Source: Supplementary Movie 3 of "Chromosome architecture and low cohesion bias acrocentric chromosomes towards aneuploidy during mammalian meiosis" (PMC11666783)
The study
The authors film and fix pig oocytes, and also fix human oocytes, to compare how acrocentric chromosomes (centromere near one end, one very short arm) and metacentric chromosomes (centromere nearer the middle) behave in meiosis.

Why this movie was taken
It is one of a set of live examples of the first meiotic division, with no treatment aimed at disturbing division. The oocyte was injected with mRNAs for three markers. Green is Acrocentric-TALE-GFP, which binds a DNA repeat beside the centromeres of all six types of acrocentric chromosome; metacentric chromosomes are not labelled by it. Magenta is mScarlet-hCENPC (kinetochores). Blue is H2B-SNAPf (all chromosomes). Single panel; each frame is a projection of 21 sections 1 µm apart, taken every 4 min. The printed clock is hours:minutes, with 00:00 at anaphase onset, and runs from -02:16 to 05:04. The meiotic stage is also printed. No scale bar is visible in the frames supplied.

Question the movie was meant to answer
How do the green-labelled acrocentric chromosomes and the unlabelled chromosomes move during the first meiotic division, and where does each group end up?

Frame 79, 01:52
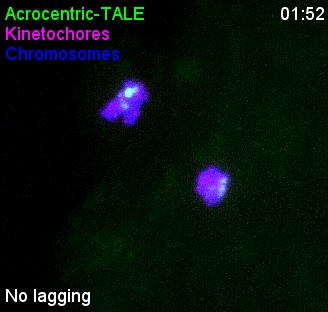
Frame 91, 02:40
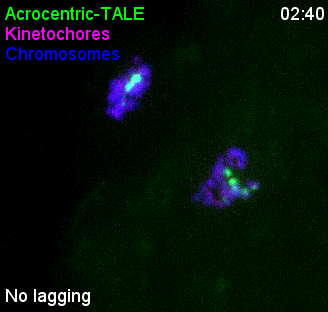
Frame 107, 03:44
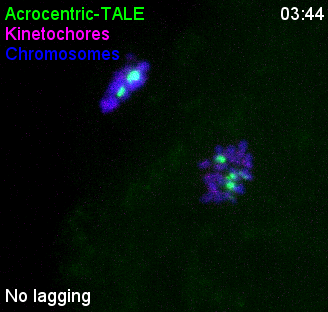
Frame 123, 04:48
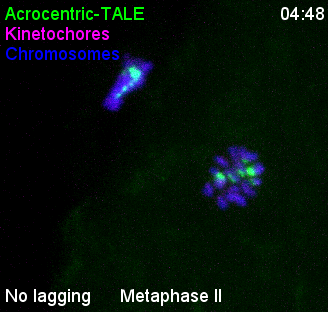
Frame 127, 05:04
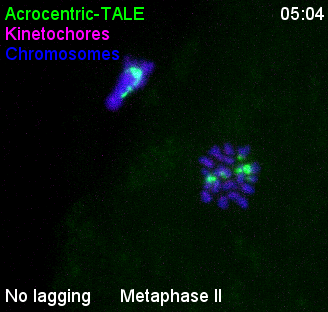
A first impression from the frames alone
The polar-body chromosomes may have formed a metaphase II-like plate seen edge-on instead of simply repacking. After loosening around 02:00, the polar-body set becomes a narrow rod. Its TALE foci line up as a streak and then a beaded chain along the long axis. The rod is about as long as the egg's plate is wide. A plate seen edge-on would give this narrow band with centromeres strung along its midline, and overlap in projection would make it look packed and TALE-bright. The notes read the rod as failed spindle assembly. Inference: the polar body may hold a spindle and a plate lying nearly at right angles to the face-on egg plate.

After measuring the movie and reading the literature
Polar-body chromosomes form a stiff tapered rod
In one pig polar body, the discarded chromosomes loosen briefly and then settle into a narrow band with acrocentric centromeres along its middle, but the band is stiff, smooth and lopsided and starts more than an hour before the egg's plate, so a compacted mass is more likely than a metaphase plate seen from the side, although without a spindle marker or 3D view this is not proved.

First, what could not be tested: no tubulin was imaged, only one projection is supplied, and sister kinetochores are not resolved in the polar body. Whether it holds a spindle is therefore open, and everything below concerns one cell, compared with two others.

The discarded chromosome set does what the reader described. After opening briefly near two hours it draws into a band about 60-66 px long and 24-32 px wide, as long as the egg's plate is across. The acrocentric centromere label leaves the outer face of the telophase mass, moves to the midline, and becomes a streak, then a chain with one large clump. The observation is confirmed.

The reading as a metaphase II plate seen side-on is not supported, though not excluded. In Movies 4 and 5 the egg's own plate is seen side-on or tilted. It shares the band's proportions and midline centromeres, and overlaps it in number of label clumps, label area and outline solidity, so none of these discriminates. Other features lean against a plate. The band is smoother than those egg sets and narrows at one end. It barely changes: registered centromere patterns correlate 0.93-0.94 over 32 minutes, against 0.66-0.78 in three eggs, and 0.92 when dimmed and noised. This has limits: egg plates also tilt out of plane, and packed telophase chromatin scores high too, so stiffness shows packing rather than absence of a spindle. The streak is present by roughly 02:30-03:00, while the egg's chromosomes are scattered; the egg is labelled Metaphase II at about 04:16-04:20. The band lies along the old telophase axis, near 50 degrees, so no new alignment is needed.

Of three polar bodies, one forms a rod, one a rigid clump, and one stays scattered and mobile until the last frame. None of the other two makes a plate. The scattered one also shows that compaction is not general.

For this cell I favour compaction of still-condensed chromosomes, about 75%, including a telophase disc that simply persists. A true plate is about 13-15%. A disc in 3D would not alone prove a plate; microtubules and paired kinetochores would be needed. The cause of compaction is untested.

The paper prints this rod in Fig. 2e at 256 minutes, with kinetochore signal along its axis, without comment in the passages found. That still is the best evidence for the plate; in the movie the kinetochore channel merely follows chromatin. Literature searches, titles and abstracts only, gave no matching description. Condensed first polar bodies are ordinary, so interest is low.

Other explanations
1) MII-like plate side-on (the finding), about 15%. For: length, W/L, TALE on the midline; Fig. 2e at 256 min shows magenta along the rod. Against: streak more than 1 h before the egg's plate, fixed angle, taper, no individual chromosomes, red profile no narrower than blue (FWHM 16-18 v 16-20 px), and 0 of 2 other PBs with a plate.
2) Telophase disc persisting side-on without a spindle: counted within the best explanation, about 15%. For: same axis. Against: loosening and swing to 25-35 deg between. A disc in 3D would therefore not by itself prove a plate.
3) Projection, focus or saturation artefact as the whole cause, about 3%: outline, TALE chain and taper persist over 30 frames. Saturation may still exaggerate merging and smoothness.
4) Squeezing of the PB against zona or egg, about 7%: not testable, PB outline dark.

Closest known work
Nearest opened: PMC11666783 (source) prints the same rod in Fig. 2e without comment; what is left is only the time course and measurements of one cell. PMC4963123 (opened): mouse, fixed; beta-tubulin and RGS2 in telophase polar bodies, RGS2 on MII spindles and the first PB; shows spindle proteins can be in a PB, makes no chromosome-plate claim. PMC3179692 (opened): calls polar bodies 'designed for apoptosis'; no PB plate data in the passage returned. PMC4418673 (not opened, abstract): egg rebuilds its spindle after meiosis I without interphase; about the egg. Established knowledge, not tested here: first-PB chromosomes often stay condensed, sometimes with spindle remnants, and degenerate. No open paper describing a pig PB rod turned up; titles and abstracts only.

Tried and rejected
W/L and length as a plate test: overlap with egg plates, not decisive. TALE area fraction, component count and solidity: overlap too. Red structure for kinetochore rows: PB red tracks blue, but red is weak late in egg controls and noise-dominated in Movie 5, so weak evidence. First registration script failed on a library argument and was rewritten. Telophase masses as rigidity control: also high, so rigidity is not specific. Movie 4's last frame differs abruptly and was kept out of trends.

